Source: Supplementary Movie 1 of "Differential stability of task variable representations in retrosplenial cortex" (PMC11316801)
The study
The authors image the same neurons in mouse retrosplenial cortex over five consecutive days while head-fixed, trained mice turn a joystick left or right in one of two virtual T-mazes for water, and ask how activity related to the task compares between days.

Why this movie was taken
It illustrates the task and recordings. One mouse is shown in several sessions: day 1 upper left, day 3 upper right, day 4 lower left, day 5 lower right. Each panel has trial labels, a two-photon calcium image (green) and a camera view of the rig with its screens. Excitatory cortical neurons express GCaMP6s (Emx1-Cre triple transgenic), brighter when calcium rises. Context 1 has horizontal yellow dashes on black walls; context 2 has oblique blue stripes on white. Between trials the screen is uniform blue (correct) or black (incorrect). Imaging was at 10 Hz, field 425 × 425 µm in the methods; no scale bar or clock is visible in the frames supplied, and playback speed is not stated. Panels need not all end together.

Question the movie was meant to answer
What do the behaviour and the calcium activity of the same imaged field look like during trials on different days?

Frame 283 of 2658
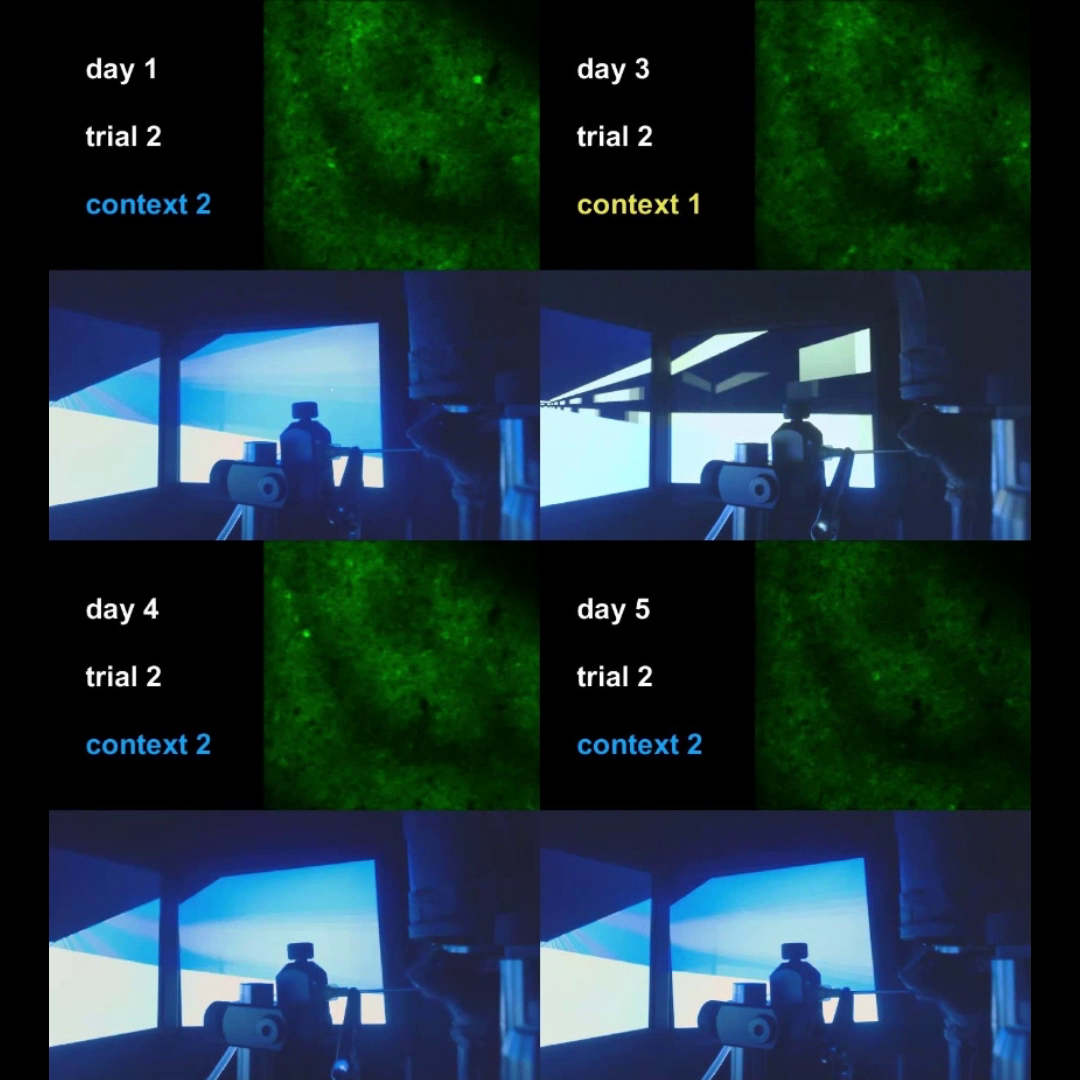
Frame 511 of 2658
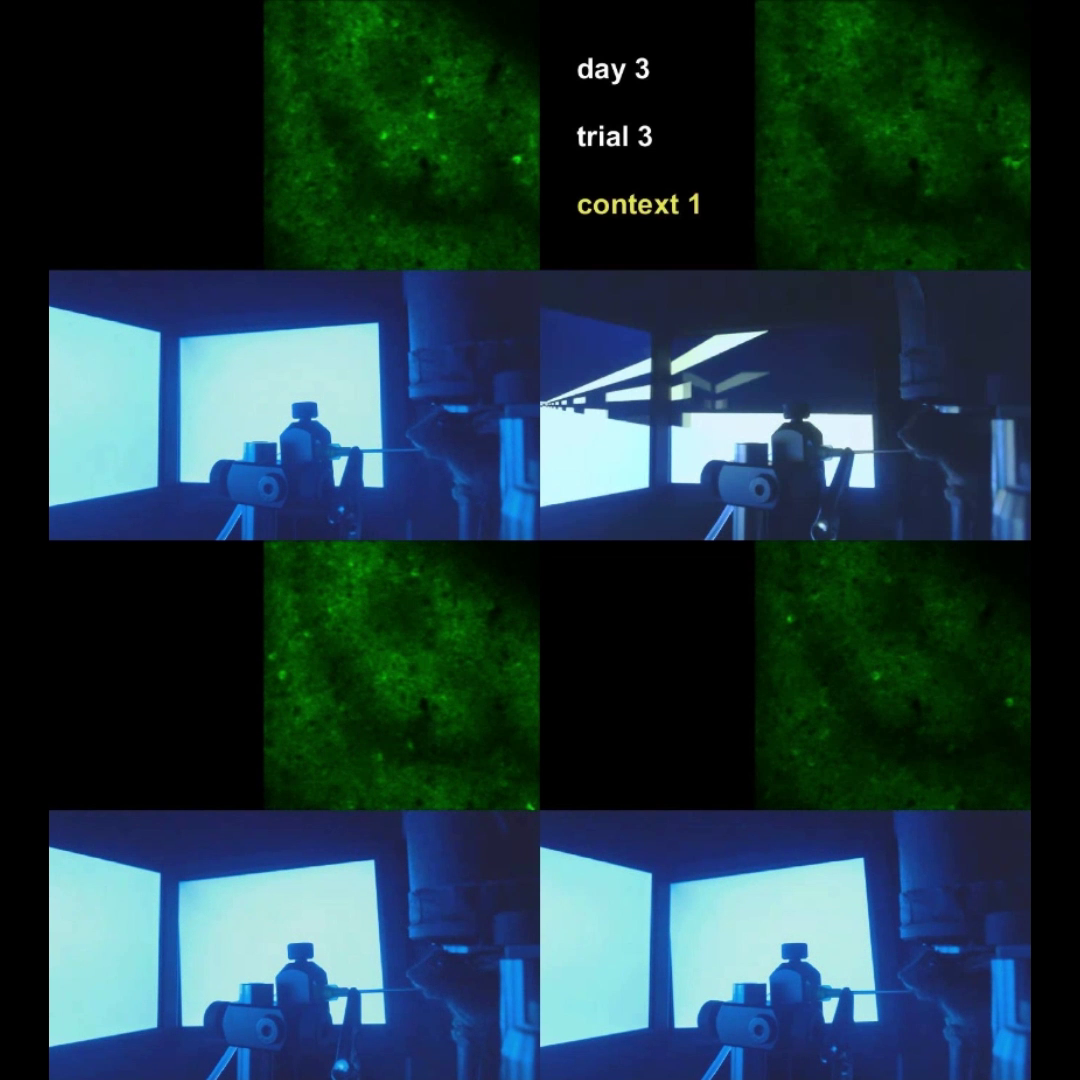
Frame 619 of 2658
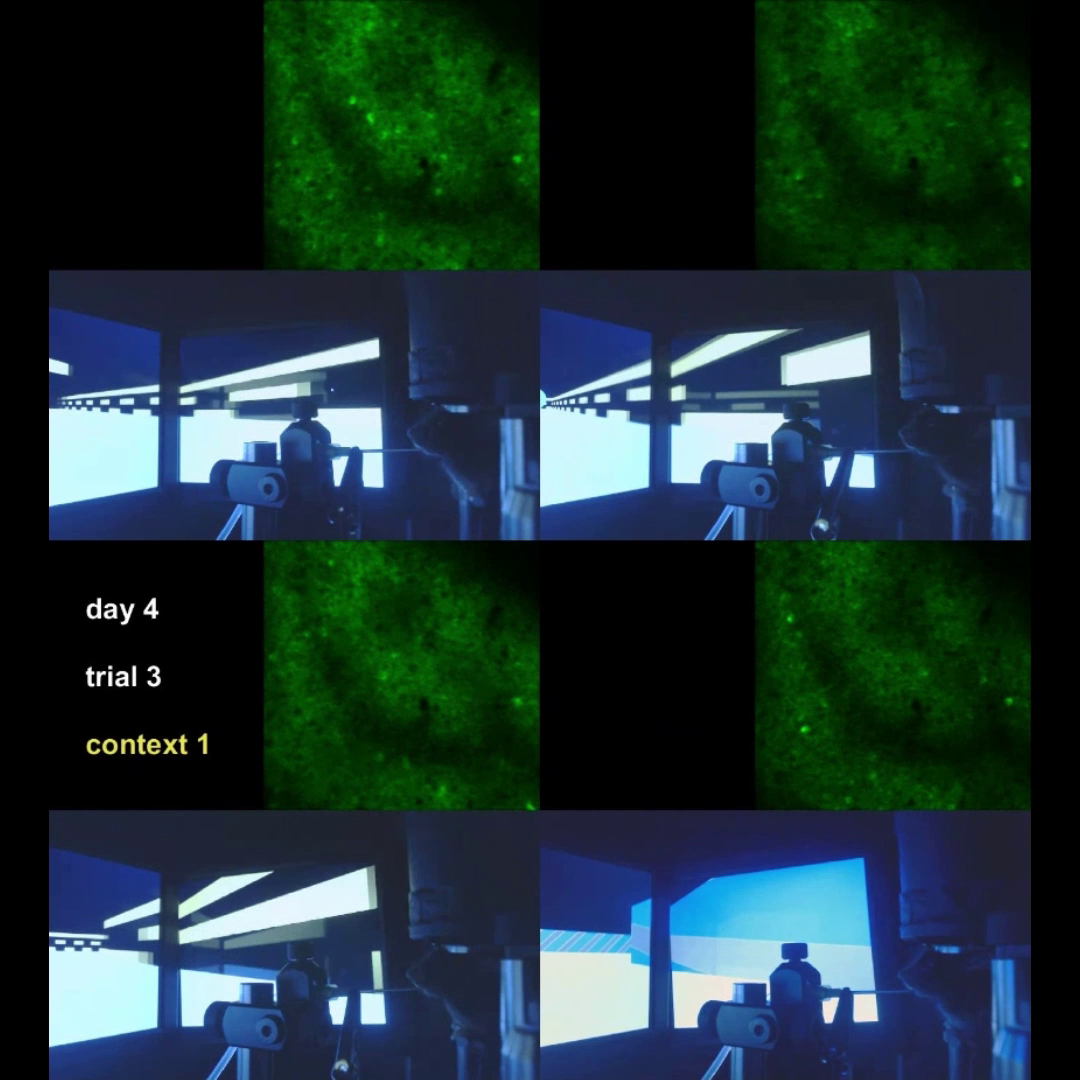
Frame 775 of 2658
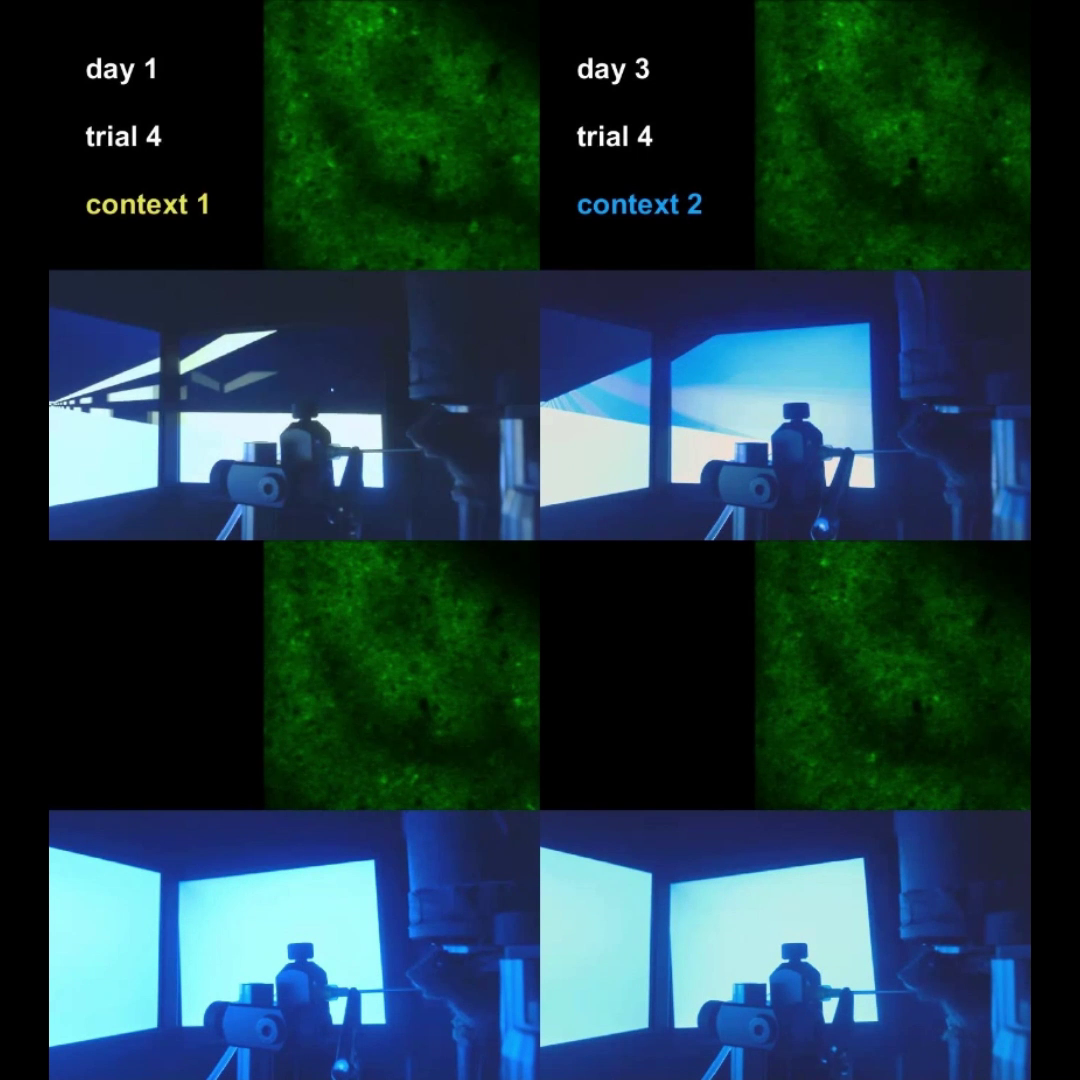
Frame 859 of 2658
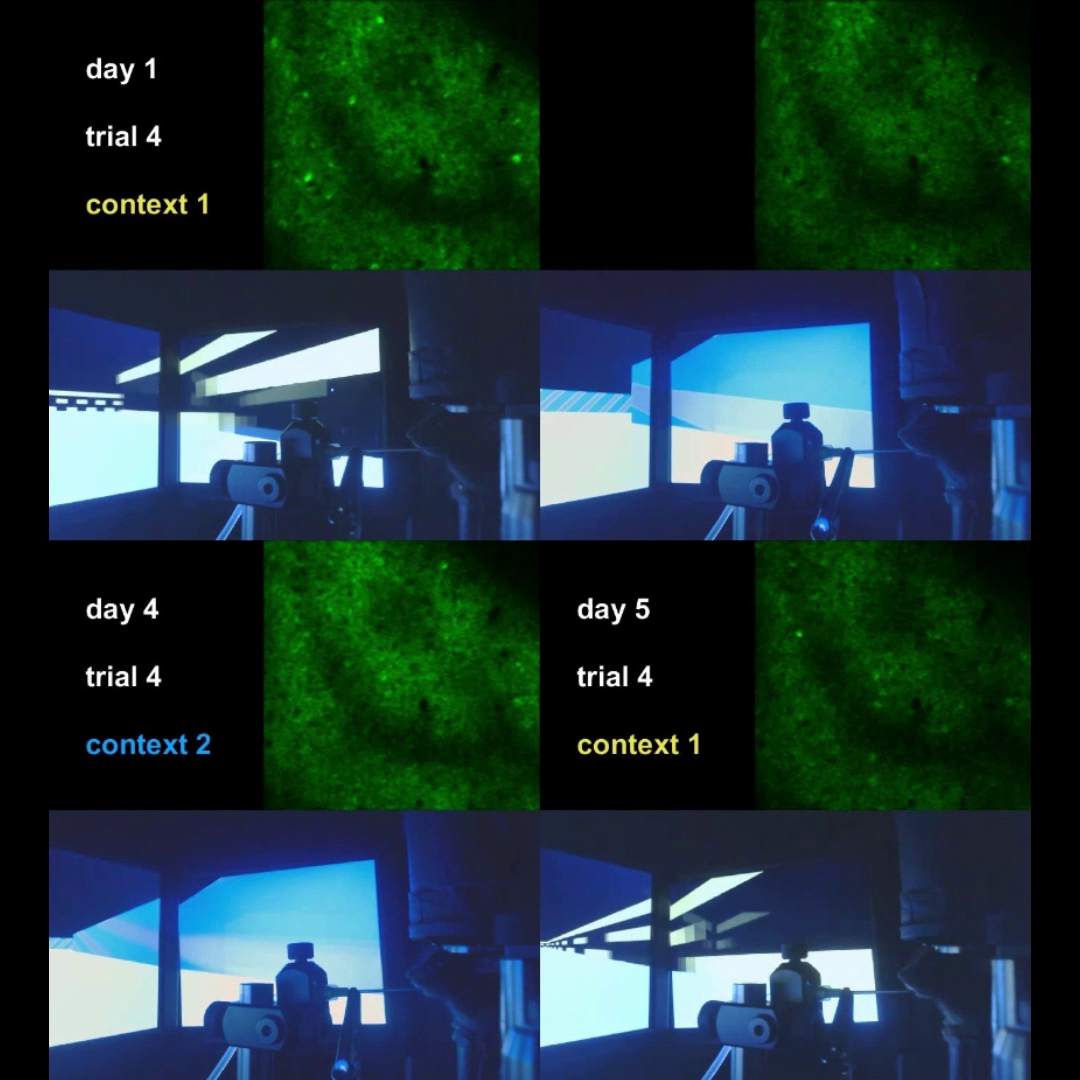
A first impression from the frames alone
The 'correct' screen appears in two tints that track the maze just completed, so context may remain visible during the outcome. Seen: after context 1 the outcome screen is a saturated cyan-blue, and after context 2 it is paler. The split holds wherever it can be compared. In the day 1 kymograph it holds across all ten outcomes and does not drift within an outcome. At frame 1279 day 5 (context 1) is cyan while the other days (context 2) are pale. At frame 1777 day 1 (context 2) is pale while days 3 and 4 (context 1) are cyan. The goal sphere seems to share the tint of its maze (frames 152 and 2198 against 1440 and 1693). The background describes one uniform blue. Inference: if the difference is on the display, outcome-period activity is not visually matched across contexts, and a decoder could read context from the screen instead of from memory of the trial. The main alternative is camera white balance or exposure set by the maze and held through the outcome; the steady tint argues against quick readjustment but does not exclude it.

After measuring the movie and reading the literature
Two-tint reward screen is a video colour artefact
The blue 'correct' screen does look different after each maze in the video, but the whole clip, including the maze floor shown earlier, shifts in red and green by nearly the same amount, so the difference most likely comes from the camera or the video editing and not from what the mouse saw.

The decisive test, reading the screen's programmed colour or measuring it with a photometer, cannot be done from the movie. What follows is indirect but consistent in red and green; blue is not settled.

In this task a mouse runs through one of two virtual mazes and, when correct, sees a blank blue screen while water is given. The first reader saw that this screen has two tints. If the animal saw them too, context decoded after the trial could be vision rather than memory.

The tints are in the video. In 40 of 40 outcomes, from four sessions of one mouse, the tint follows the maze just completed and stays flat. The goal sphere shares it.

But the split is already there while the mouse is in the maze. Green during the maze reaches at most 238 in 20 of 20 context 2 clips and at least 252.6 in 20 of 20 context 1 clips. Between contexts the floor shifts by 1.073 in red and 0.917 in green; the outcome screen at the same place shifts by 1.064 and 0.920. From trial to trial, the green ceiling in the maze predicts that in the outcome within each day (r 0.85 to 1.00, five trials each). The same green ratio holds on dim rig parts and on clipped screen. I infer that camera balance and exposure, or editing, was set per clip. It does not drift or depend on the previous trial. Which of the two did it is untested.

Several measurements do not fit neatly. The sphere's red ratio is 1.095. The maze ceiling shifts by only 1.01-1.03 in red and 0.91 in blue, while unclipped blue in the outcome shifts by 0.83. Rig parts during the maze do not follow the outcome ratios in red and blue. The two mazes cast different light, which may explain this, but a small blue difference on the display remains possible, about 5%. The argument also assumes both mazes share a floor, as drawn in Figs 1a and 2a.

The paper describes one uniform blue screen. Context decoding falls after trial end in Figs 6 and 7, though on day 1 the population value is still above chance; the fraction of context-decoding cells is near its pre-trial level in the last bin (Supplementary Fig 9b). The paper's context window, 1.5-3 s, lies before the outcome.

The nearest paper opened, PMC10278547, shows exposure and post-processing distorting colour in headset software. Nothing biological is new here: a correct observation with an ordinary cause, and a caution against reading stimulus colour from a rig video.

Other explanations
1. Different displayed outcome colour per maze (first reader's inference). For: light on rig parts changes too in the outcome (objective B about 135 to 112), and the unclipped blue ratio is lower there than on maze ceiling (0.83 against 0.91). Against: the R and G shift precedes the outcome in 40 of 40 clips; the shared, co-varying green ceiling; Methods say 'uniform blue' and Fig 1a draws the same sphere. As main cause about 2%; as a small blue addition about 5%.
2. White balance readjusting freely during the clip. Against: no ramp after the fade-in, no dependence on the previous trial's context, no drift through the outcome. A balance held within the clip belongs to the best explanation. About 2%.
3. Reused footage. Against: the closest same-context pair in each day differs by 2.15-2.48 grey levels, neighbouring frames by about 0.5. About 1%.
4. Compression or colour smear from the maze. Against: flat for the whole outcome, same on large uniform areas and rig parts. Under 1%.

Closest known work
PMC11316801 (source; opened): same task and movie; says one uniform blue screen; does not mention two tints.
PMC10278547 (opened for camera and saturation passages; nearest paper opened): in virtual-reality displays, default camera exposure and post-processing in the rendering engine saturate and distort colours, so they must be disabled and measured. Same: automatic exposure or post-processing can make colour unreliable. Differs: it concerns a virtual camera inside headset software, not a camera filming a mouse rig, and no context-linked tint.
PMC8551135 (display colour calibration; search opening only): same concern, headset displays.
PMC8523535 (RSC context-value imaging; opening only): related biology, not this question.
Left as new: only that this particular video carries a context-linked colour cast; no new biology. None of 7 searches returned this artefact; that camera white balance shifts with scene colour is general knowledge.

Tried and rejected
Two outcome detectors found no runs because the patch included the joystick; fixed in a check, which found 10 of 10 outcomes in each panel. Reused footage: rejected. Drift in the outcome and carry-over from the previous trial: none seen. Display-only colour change as main cause: contradicted by floor and green ceiling. Blue references (maze ceiling, glow below the screen, tripod, webcam, pillar, post): inconclusive, as the mazes light them differently. Floor and outcome R correlate by trial within context (r=0.52 and 0.73, a check, days pooled), weaker than the ceiling. Neural decoding was not attempted: all 40 movie outcomes are correct, so context and choice side are tied.

